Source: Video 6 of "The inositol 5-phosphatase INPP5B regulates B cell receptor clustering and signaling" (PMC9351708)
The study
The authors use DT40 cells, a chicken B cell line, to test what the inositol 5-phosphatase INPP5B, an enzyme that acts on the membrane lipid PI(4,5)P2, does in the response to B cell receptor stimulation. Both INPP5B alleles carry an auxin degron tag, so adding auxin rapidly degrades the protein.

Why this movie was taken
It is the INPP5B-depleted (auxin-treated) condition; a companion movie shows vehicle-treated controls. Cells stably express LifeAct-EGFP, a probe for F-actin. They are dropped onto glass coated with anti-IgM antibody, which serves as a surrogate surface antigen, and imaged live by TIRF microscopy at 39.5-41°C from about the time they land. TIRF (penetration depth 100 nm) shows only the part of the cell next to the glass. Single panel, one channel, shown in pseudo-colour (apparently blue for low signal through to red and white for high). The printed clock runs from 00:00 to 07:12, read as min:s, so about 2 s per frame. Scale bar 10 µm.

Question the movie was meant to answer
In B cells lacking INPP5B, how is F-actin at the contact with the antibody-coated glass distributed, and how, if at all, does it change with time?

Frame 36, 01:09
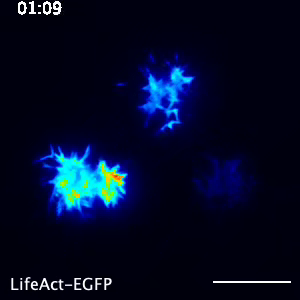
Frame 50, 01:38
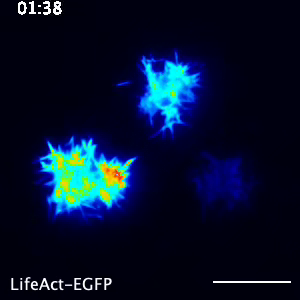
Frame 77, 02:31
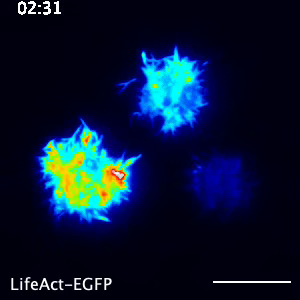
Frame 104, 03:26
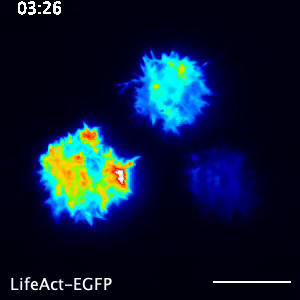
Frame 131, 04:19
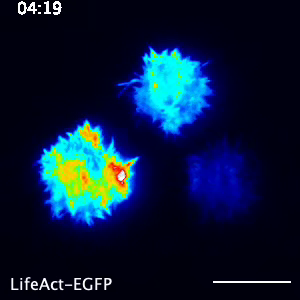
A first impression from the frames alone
The upper cell's actin density keeps a map of the order in which it touched down. Seen: the denser zone at 5:19 and 7:12, including its tongue toward the lower edge, resembles the branched area that filled by about 1:26-1:38. The flanks that spread afterward (from about 1:50-2:28) stay thinner for nearly five minutes, with a fairly distinct boundary. Inference: the contact does not mix or level its cortex, so older contact keeps more actin. This is the inverse of clearance, where the oldest region would be emptied first. Alternatives are a thicker cell body or closer apposition over the old area.

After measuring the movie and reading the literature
Old actin patch lingers but slowly levels out
In a B cell lacking INPP5B, the part of the contact that became actin-dense first keeps its actin while later-spread flanks slowly brighten toward it, so the pattern fades over minutes and is not a reliable record of touchdown order.

The upper INPP5B-depleted cell lands on a few branched actin ridges, fills a dense middle with a lower tongue by about 1:38, then spreads dimmer flanks. The first reader proposed that this density pattern is kept as a map of touchdown order. What counts against that comes first: contact age fails as a predictor once edge distance and arrival definition are controlled, the contrast levels, and pattern memory over two minutes is as evident in controls. No membrane marker exists to test apposition.

The zones are real. After conversion of the pseudo-colour to a scalar, the old zone holds steady while the flanks rise from 0.146 to about 0.30; the ratio falls from 2.39 to 1.19. Much of the remainder is geometric: at equal distance from the edge it is 1.03 to 1.15. The tongue survives at 1.11. Resemblance to the 1:38 image drops from 0.94 to 0.43.

Arrival time correlates with late intensity (-0.37), but edge distance does equally well, and the partial correlation (-0.11) is typical of rotated maps. Across thresholds, edge-matched early/late ratios are 1.03-1.05 in the upper cell, 0.94-1.10 in the right and 1.17-1.19 in the left. Only 1 of 3 cells beats the null, at one threshold; scoring arrival as time to half of each pixel's own final level leaves 0 of 3.

Pattern memory was then compared at matched spreading stage. Over two minutes it holds in 3 of 3 depleted LifeAct cells (0.47-0.85) and also in 2 of 2 controls (0.59-0.74). My earlier clock-matched contrast overstated a depletion effect. What differs is amount: the earliest 40% of contact keeps 97-99% of its peak in 3 of 3 depleted cells, against 55% and 80% in 2 of 2 controls. These are small numbers from one movie each, with unequal time since peak, but they match the paper's finding, plotted for 45 foci, that depleted cells do not clear early contact actin. Another depleted cell in Fig. S4A has a bright early core and dim later lobe. Cofilin or Wdr1 loss in another B cell line likewise blocks central clearing.

Seen: retention of early actin, and slow catch-up of flanks in one cell. Untested: cause. A depleted Tubby cell shows a similar early-bright pattern that relaxes, so apposition may contribute. The opposite sign of the age effect in depleted and control cells in one version of the test is a lead only. The main biology is already in the source paper.

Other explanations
1. True contact-age map (older contact keeps more actin, no levelling), about 10%. For: in a check edge-matched old/new ends at 1.04-1.22 in 3 of 3 depleted cells and 0.87-0.98 in 2 of 2 LifeAct controls; the Fig. S4A auxin cell has a dim late lobe at 5 min by eye. Against: with other thresholds and rotated-map nulls the upper cell gives 1.03-1.05 and the right cell 0.94-1.10, all within null; the left cell gives 1.17-1.19 and exceeds it at one threshold of three. With time to half of own final level, 0 of 3 exceed null (1.00, 1.03, 0.88). Contrast also levels over time in the upper cell.

2. Closer apposition or thicker cell body over the old area, about 15% as the main cause, likely a contributor. For: one depleted Tubby cell shows an early-bright pattern that relaxes (edge-matched 1.24 to 1.05). Against: not decisive either way, since Tubby reports PI(4,5)P2 and not neutral membrane. Untested.

3. Display artefact, under 5% as sole cause. The palette exaggerates the blue-to-cyan step, so the boundary looks sharp, but the difference survives conversion to a scalar.

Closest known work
Nearest: PMC9351708 (source, opened): same movie; reports persistence of early contact actin and lack of clearance. Left as new: only the absence of a robust contact-age rule and the slow filling of later-spread areas, which is measured in one cell by zones.

PMC8076898 (opened, passages): A20 B cells depleted of cofilin or Wdr1 on anti-IgG glass spread less, fail to clear central actin and lose peripheral dynamics. Same failure of clearance; different cells and perturbation; no arrival-time map seen.

PMC6162341 (opened, passages): forced PIP5K-beta at the cytotoxic T cell synapse maintains actin there. Same lipid-to-actin logic; no map of contact age seen.

PMC8318000 (opened, passages): GMF-gamma lies inside the peripheral actin ring and is proposed to disassemble older network. Intact clearance, so the opposite situation.

PMC10715734 (search abstract only, not opened): N-WASP and actin foci in contracting B cells; not the same measurement.

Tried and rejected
Raw arrival/late-intensity correlation (-0.37): edge distance alone gives 0.43 and the partial is within null. Left cell went the other way, partial -0.38 with no rotation as strong, and right -0.22 (3% of rotations), but both lose this with own-half-level arrival. A fixed 1:38 cut was rejected because the right control spreads late, which made its old zone look brighter (1.24 deepest band); a per-cell quantile gave 0.98. Clock-matched pattern memory as evidence of a depletion effect was rejected after stage matching showed memory in controls too. Texture autocorrelation did not separate old from new zones in the upper cell (0.49 against 0.44 at 120 s); that script failed before the control Tubby value. Control-left footprint had a hole; filling it left the ratio at 0.85-0.90. Positive check: just after the old zone forms, the age ratio is about 1.6-4.8 in every cell.

